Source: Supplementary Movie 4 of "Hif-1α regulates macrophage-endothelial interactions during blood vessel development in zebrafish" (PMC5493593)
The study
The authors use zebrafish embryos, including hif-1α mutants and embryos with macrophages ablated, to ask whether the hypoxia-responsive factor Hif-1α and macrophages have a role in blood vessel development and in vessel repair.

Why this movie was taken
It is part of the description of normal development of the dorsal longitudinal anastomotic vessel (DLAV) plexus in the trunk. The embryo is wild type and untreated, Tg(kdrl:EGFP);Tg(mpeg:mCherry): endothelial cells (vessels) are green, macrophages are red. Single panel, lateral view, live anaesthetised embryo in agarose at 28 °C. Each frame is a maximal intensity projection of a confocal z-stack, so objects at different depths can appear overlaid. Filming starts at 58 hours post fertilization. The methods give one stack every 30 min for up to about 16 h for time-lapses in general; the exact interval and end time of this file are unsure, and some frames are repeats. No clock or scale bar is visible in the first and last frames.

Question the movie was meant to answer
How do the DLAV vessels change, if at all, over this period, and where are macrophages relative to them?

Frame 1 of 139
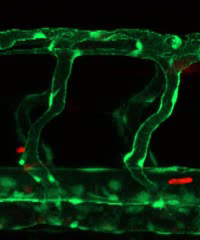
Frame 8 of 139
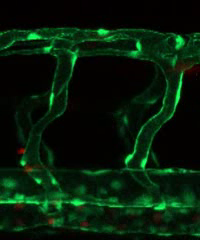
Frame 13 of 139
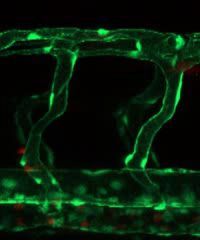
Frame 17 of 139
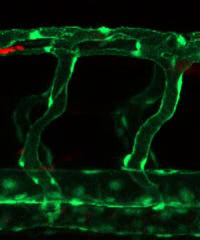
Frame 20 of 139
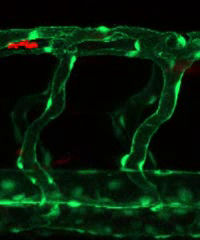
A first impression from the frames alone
Two endothelial cells at one vessel base separate in opposite directions, one likely crossing the aortic roof level into the slanting segment. Seen: early on, two bright cell bodies flank the lumen at the base. From about frame 39 one stretches and moves up its wall, lying well above the base by frames 80-135. The other sits at aortic roof level in frames 61-66. By frame 69 a bright body lies just below the roof in the slanting segment, and the position above it is vacated. My notes treated this body as newly appearing; the simpler reading is that the same cell slid toward the vein. Established: endothelial cells often migrate against flow, and cell rearrangement can dismantle a connection. Inference: cells in one open tube are being sorted, one to the retained vessel and one to the branch being reduced. A single uniform flow cue would not easily give opposite directions.

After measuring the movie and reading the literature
Two cells at a vessel base move apart
At the foot of one small trunk vessel in a live zebrafish embryo, a cell body on one wall creeps upward while one on the opposite wall slides down past the roof of the aorta, but the lower piece of vessel keeps its width, so there is no sign that a branch is being dismantled.

The first reader saw two bright endothelial cell bodies at the foot of the second intersegmental vessel part in opposite directions. That is correct for this vessel: 1 of the 2 bases in the field. The movie holds 23 distinct stacks, the rest being repeats. Relative to the aortic roof, the left-wall body stays about 12 pixels above until stack 4 and then climbs to about 25-35 above. The right-wall body descends from 13 above at stack 5 to 2 above at stack 10, lies 7 below at stack 11 and 8-10 below afterwards. The one large step is bridged by shape: a tail before, a streak during, a compact body after, and the area gained below matches that lost above. The same cell sliding down is far likelier than a second cell appearing. Drift is horizontal and trunk growth is too small.

The explanation offered, cells sorted between a kept vessel and a branch being reduced, goes beyond the pixels. The tests that would decide it (flow, nuclei, junctions, depth of the aortic and venous mouths) cannot be made here. What can be measured does not show reduction: the slanting segment's walls are 7-9.5 pixels apart early, 6-7 midway and 8-9 late, and its dimming follows the aorta's. The midway narrowing, just before the cell enters, and four unresolved stacks count against certainty. A cell enters this segment and stays, whereas pruned vessels described elsewhere lose lumen and cells.

The neighbouring vessel, whose slanting root is plainly kept, shows only half the pattern: its left-wall body rises about 15 pixels, its right-wall body is nearly static. So the upward move is not special to a losing branch, but the full separation is a single event, and I cannot exclude that it is special to vessel 2.

The best reading is ordinary migration along an open-looking vessel root. Cause and direction relative to flow are untested; with one-way flow, one cell would travel with it, which fits published mixed polarity.

Five other movies could not test the pair; one shows, by eye, an upward-moving left-wall body. The source paper uses this movie for the DLAV, and Figure 6b crops away the bases; the supplement has nothing on it. Geudens 2019 is nearest, tracking cells through three-way links; Weijts 2018 reports upstream migration in veins. What remains new is one late example. A nuclear reporter with flow imaging would settle it.

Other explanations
1. Reader's reading: a three-way link being dismantled, cells sorted between a kept and a losing branch (17%). For: such links are common and reported to resolve with divergent polarity; the cells do separate; vessel 1, plainly kept, does not show clear separation, so separation may be special to vessel 2; transient narrowing at stacks 6-10. Against: width recovers, no selective dimming; a cell enters the supposed losing branch and stays.

2. The aortic mouth closes and vessel 2 becomes a plain vein, the slanting segment being kept (10%). For: roof line across the base tends to be brighter later (43-113 in stacks 0-10; 82-135 in most later ones). Against: very noisy (49 in stack 16), projection cannot place the line in depth.

3. The lower body is a different cell coming into view (5%). For: one coarse step, peak drops 214 to 175. Against: gradual approach from stack 6, elongated intermediate, conserved area.

4. Drift, growth or roll (3%). Against: drift is horizontal, growth too small, opposite vertical motions on two walls of one tube.

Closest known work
PMC6737902 (passages opened), Geudens 2019: nearest. Same: intersegmental vessel roots, transient three-way links in at least 77.5% of future arteries, tracked cells moving dorsally in future veins and staying or moving slightly ventrally in future arteries; polarity mixed within each class (60% ventral, 52% dorsal). Differs: 32-54 hpf in the tracking passage, class averages. What is left as new: one late (from 58 hpf) example of two cells parting within one vessel root without narrowing.

PMC6294260 (passages opened), Weijts 2018: upstream migration in veins, none found in arteries. Same: dorsal movement. Differs: a downward mover in the same root is not described in passages read.

PMC4401640 (passages opened), Franco 2015: regression as anastomosis in reverse, cells moving apart. Differs: disrupted/stenosed lumen, not seen here.

PMC3795766 (passages opened): eye vessel pruning with lumen collapse and cells leaving. Differs: here a cell moves in.

PMC4401649, PMC8318303: not opened, abstract openings only; pruning by cell rearrangement.

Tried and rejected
An earlier draft said vessel 1 repeats the pattern; the kymograph narrows this to the upward half only. The +14 to +21 track of vessel 1's right body is rejected as likely capture of signal near the vein. The track of vessel 1's slanting left body merged with the left-base track by stack 11. Roof-line brightness as a test of aortic mouth closure was too noisy. Figure 6b times did not map onto a clean 30-min spacing by eye, so no speeds per hour.

